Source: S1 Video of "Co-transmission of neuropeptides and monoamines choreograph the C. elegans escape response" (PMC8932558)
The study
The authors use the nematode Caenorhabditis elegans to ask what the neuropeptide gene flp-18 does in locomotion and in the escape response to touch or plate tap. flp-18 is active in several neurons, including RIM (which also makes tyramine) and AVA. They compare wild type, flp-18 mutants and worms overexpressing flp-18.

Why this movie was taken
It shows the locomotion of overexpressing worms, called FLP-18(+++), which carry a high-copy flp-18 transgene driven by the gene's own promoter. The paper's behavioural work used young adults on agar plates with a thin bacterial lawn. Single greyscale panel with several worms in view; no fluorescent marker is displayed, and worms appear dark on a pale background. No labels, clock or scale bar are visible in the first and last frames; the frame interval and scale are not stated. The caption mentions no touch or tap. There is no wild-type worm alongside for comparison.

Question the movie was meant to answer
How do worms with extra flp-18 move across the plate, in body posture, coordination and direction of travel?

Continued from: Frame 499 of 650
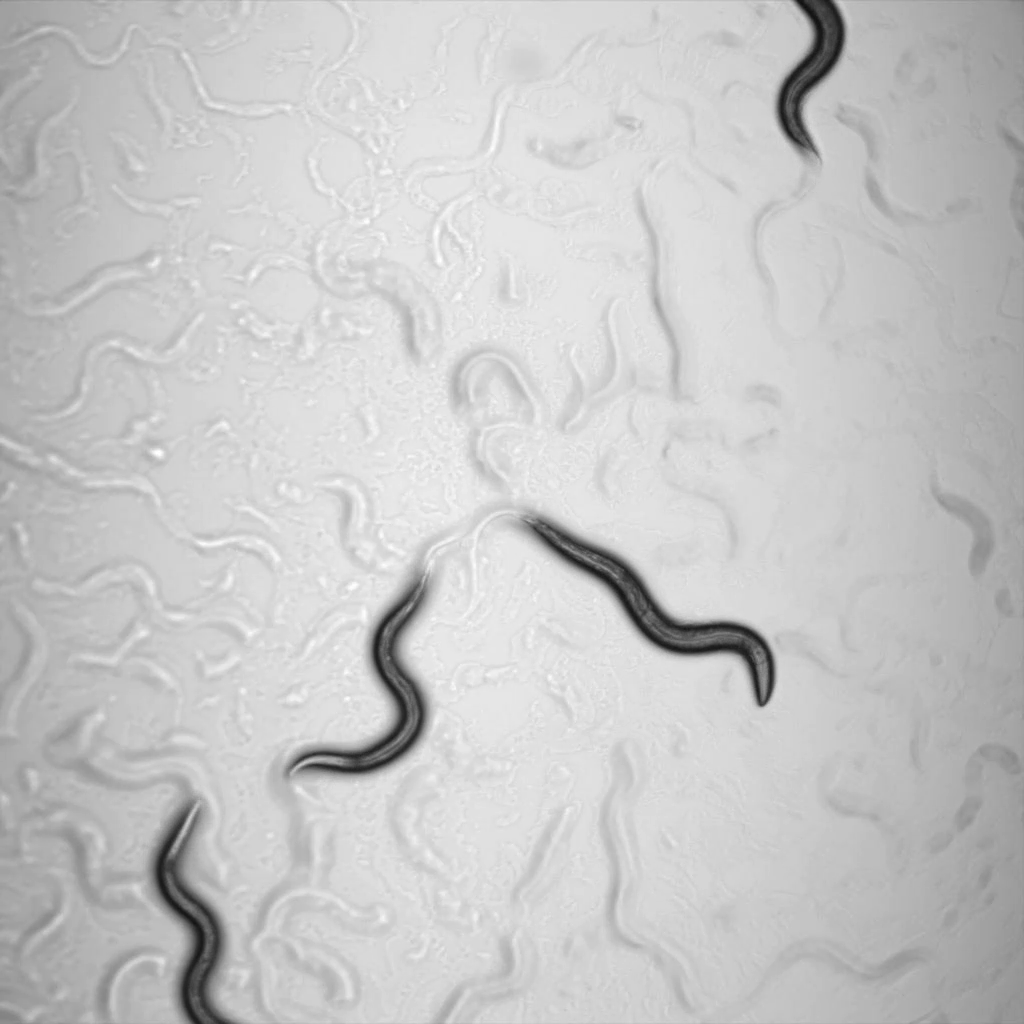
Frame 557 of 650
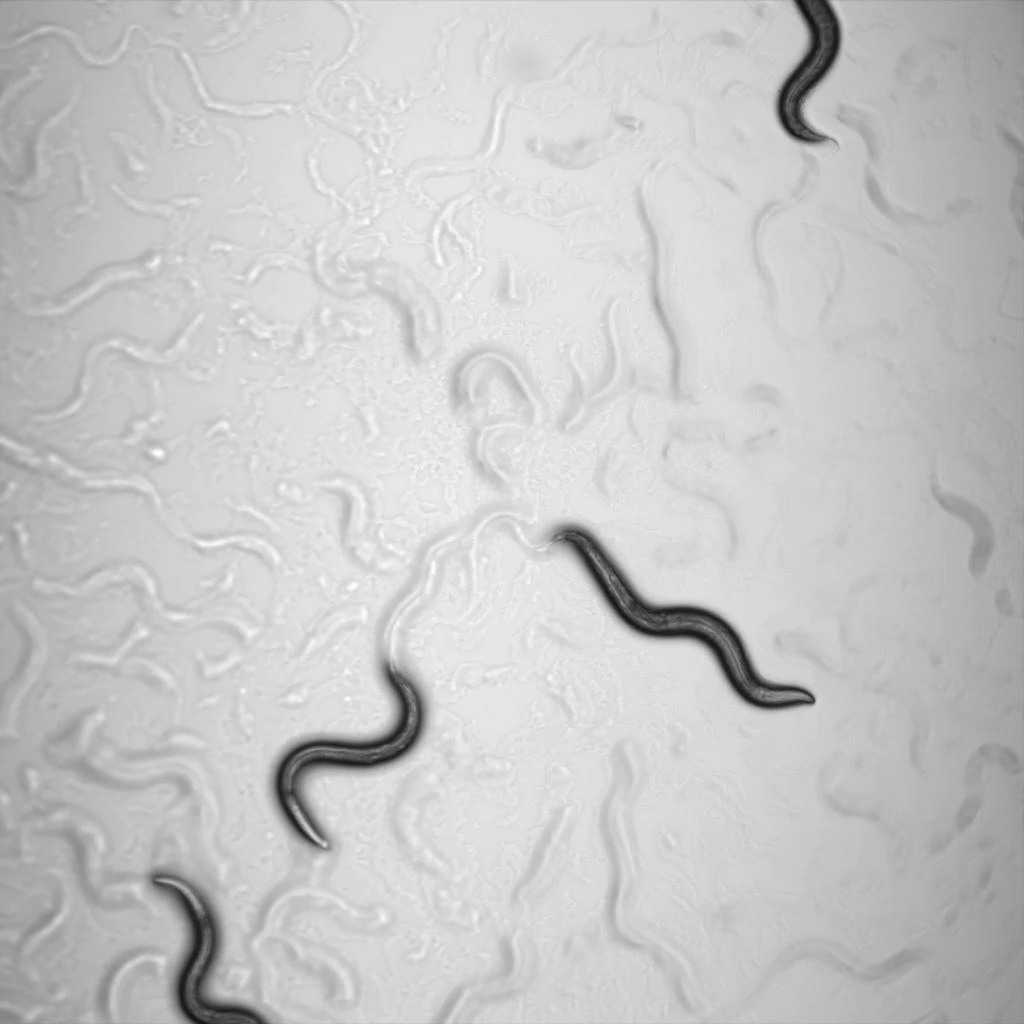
The shared forward phase breaks up: the fourth worm appears to switch to backing, while the third makes its strongest forward run. The fourth worm's head hooks briefly and withdraws, slowly then faster, along the path of its neck. The bend behind stays nearly fixed on the agar and ends closer to the head, a headward wave consistent with A-type drive under AVA. No visible worm touches it, so the switch is probably spontaneous, though its rear is out of view.

The third worm's head sweeps to one side, hooks to the other and extends, turning that swing into a deep new bend. Its tail follows its groove for about a quarter of a body length, so a deep bend and B-type propulsion coexist.

The first worm's right-angle neck bend relaxes and its head swings the other way, so it was steering, not starting an omega turn. Its tail creeps forward and curls. The neighbour also curls its tail but barely moves, leaving its direction unclear.

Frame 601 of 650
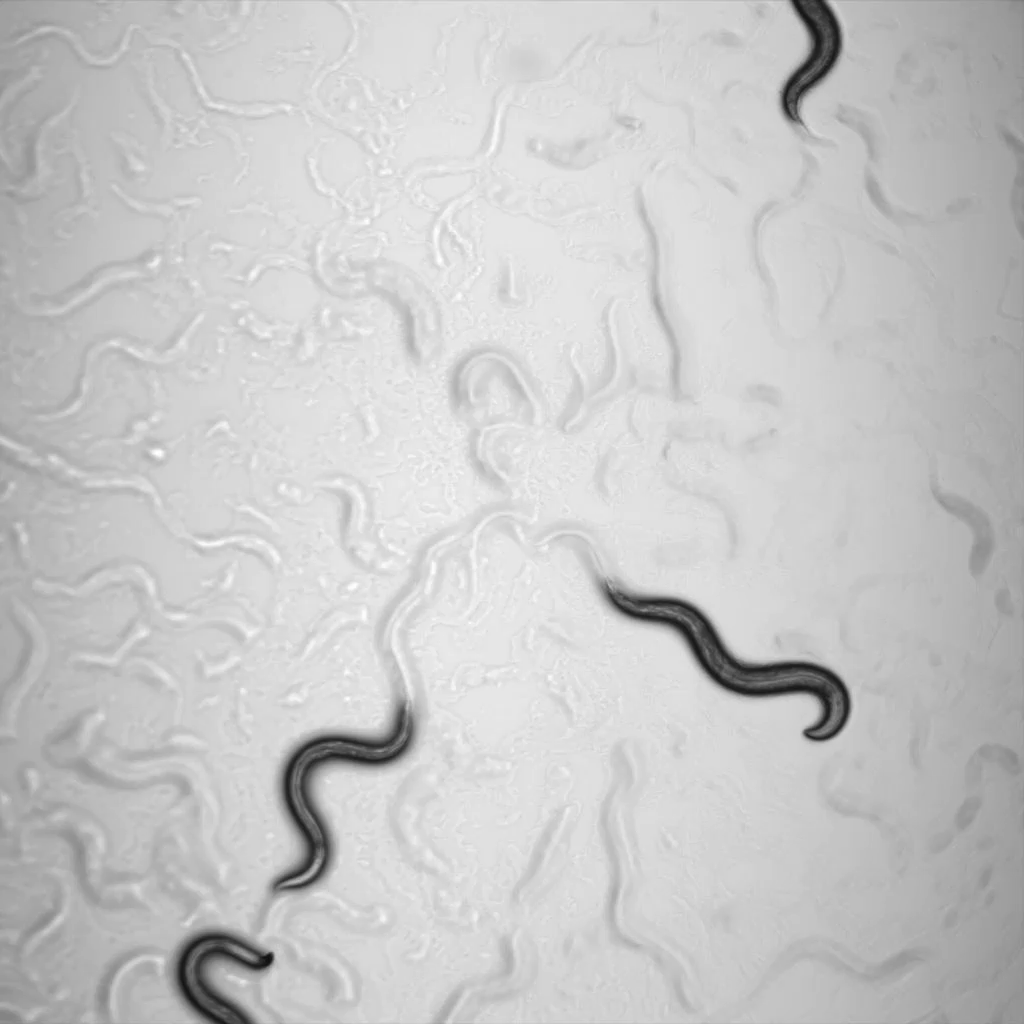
The fourth worm follows its reversal with a sharp turn, the third animal to do so. Its head withdraws, swings across and curls tightly to the other side. This suggests sustained one-sided contraction, but its rear is hidden, so renewed B-type drive and completion of an omega turn remain unproven. No visible contact prompts the turn.

The first worm makes a similarly steep head bend without reversing first. It sweeps its head to one side, extends, then tightens it into a hook on the other as its tail keeps sliding forward along its groove. Deep bending can therefore arise within forward crawling, as in the initial coil. Excess FLP-18 might amplify these bends, but normal steering remains possible.

The third worm advances slowly, then faster late on as its head bends the opposite way and its tail follows. The neighbour's tail uncurls and draws forward, resolving its direction as forward. Head-to-tail coordination thus persists despite the steep bends.

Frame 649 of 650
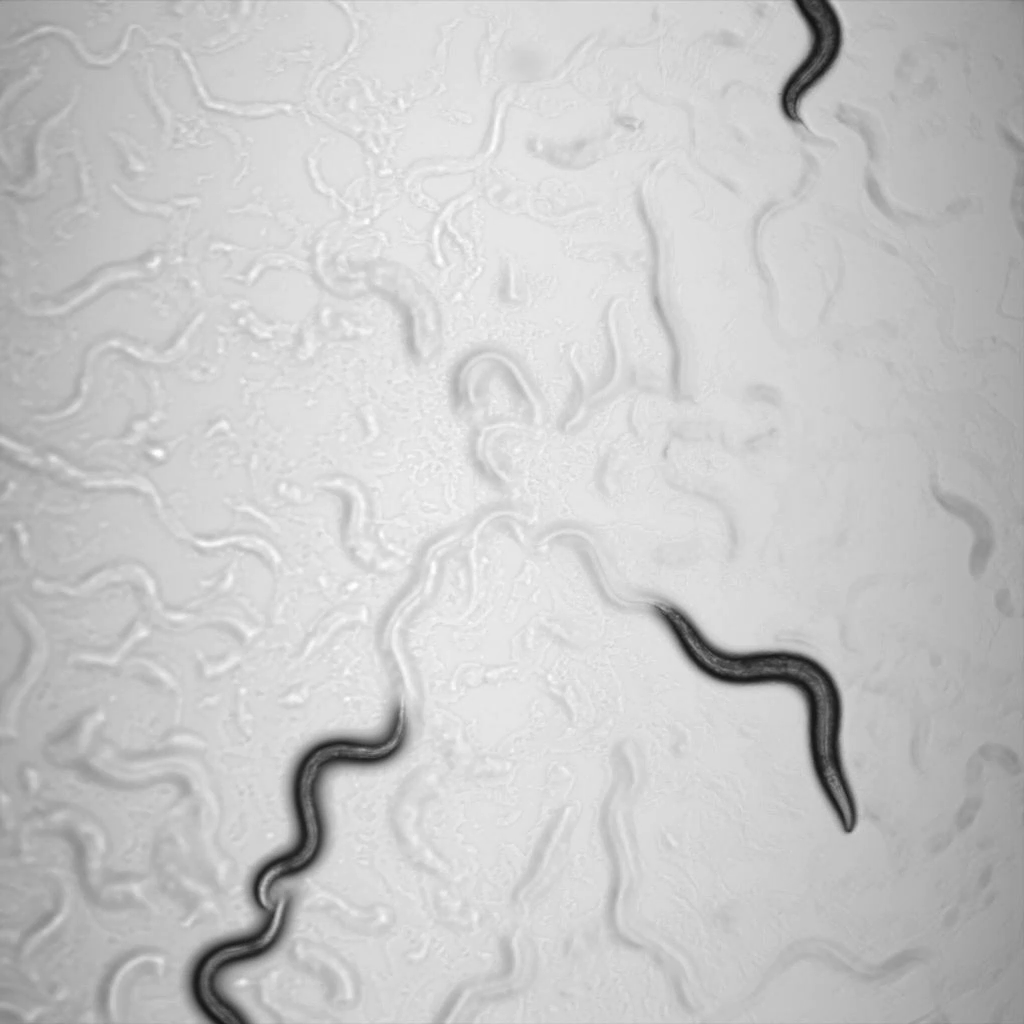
The first worm turns its steep head hook into forward travel. Its head uncurls and extends into fresh agar while its tail slips along its groove, quickly and then more slowly. The hook's apex stays nearly fixed on the agar and becomes a right-angle bend further back along the body, a tailward wave consistent with B-type drive. The deep bend was therefore steering, not the start of an omega turn.

The fourth worm opens its tight curl without closing a loop, so no omega turn followed its reversal. Its extending head meets the third worm's head, and the two overlap while both bend. Nose touch usually recruits AVA and reversal, yet neither clearly backs away; the third barely advances. The neighbour pauses.

Overall, these FLP-18(+++) worms bend deeply in episodes, switch direction often, but keep ordered waves both ways. Excess FLP-18 probably alters bend depth or turning more than rhythm, though this needs wild-type comparison.

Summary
Forward crawling in *C. elegans* runs on tailward bends driven by B-type motor neurons, and backing on headward bends driven by A-type neurons under AVA. FLP-18 probably tunes this circuit and the muscle more slowly, although no neural activity was visible here. The first worm coiled while crawling forward (frames 51–109), then crawled out of the coil by frame 151, while the third worm backed briefly (51 to about 85). The neighbour began backing by frame 199, after touching another worm, and continued until about frame 355, covering more than one and a half body lengths. The third worm backed slowly from about 257 to about 400, and the first from about 289, so all three were backing by frame 307. The first worm then closed an omega-like loop by frame 333, and the neighbour did so by frame 371. The first worm left its hairpin by a second reversal (about 380–439) before crawling forward. The neighbour left its turn in a forward run (407–451). All four visible worms crawled forward at frames 469–499, with shallower bends. A fourth worm backed and curled its head (557–601) but opened without closing a loop. At the end the first worm had crawled forward after a steep steering bend and was slowing.

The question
The movie answers this partly. FLP-18(+++) worms switch direction often: the three worms followed throughout each reversed at least twice or for a long stretch, with little net travel. They bend deeply in episodes, mostly in reversals, turns and steering (frames 109, 259–371, 601), and adopt moderate waves during runs (431–469). Waves stay ordered, passing tailward in forward crawling (151, 469, 649) and headward in backing (259–277). The study's companion touch movies give a limited comparison. Body curvature during backing, scaled to body length, was about 8 in the neighbour and in a touched FLP-18(+++) worm, against about 6.3 in one touched wild-type worm; forward bends largely overlapped. The caption for a companion line, overexpressing FLP-18 from RIM, AVA and AVD, describes uncoordinated locomotion, deep bends and increased reversals, and likens it to this one. This movie alone cannot show that reversal frequency is abnormal, because few animals were seen, none was wild type, contacts confuse triggers, and scale and timing are missing.

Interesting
First, the initial coil formed during forward crawling with no reversal visible before it, although the recording begins only just earlier (51–109). Excess FLP-18 might let steering bends deepen into coils. The sequence is fairly clear, but the cause is uncertain. Count coils without reversals in isolated wild-type, mutant and overexpressing worms, then restrict the transgene to RIM or AVA.

Second, the third worm swept its head while standing still (181–253) and kept sweeping while it backed (257–400). In wild-type escape, RIM tyramine suppresses head movements during backing, with LGC-55 relaxing the neck (PMC3614513), and the companion caption reports that touched FLP-18(+++) worms fail to suppress them. Excess FLP-18 may oppose tyramine at the head circuit. I am moderately sure of the behaviour here, less so of the explanation, since this reversal was slow and untouched. Compare head sweeps during spontaneous and touched reversals in wild type, lgc-55 mutants and FLP-18(+++) worms, and image calcium in neck muscle.

Third, the neighbour's reversal was long, yet other work finds that raising FLP-18 shortens reversals and that flp-18 mutants make longer but fewer ones (PMC5965667). Contact with other worms, very high transgene copy number or chance could explain the mismatch. Measure spontaneous reversal length and frequency in isolated worms across transgene doses, with and without NPR-4 in AVA.

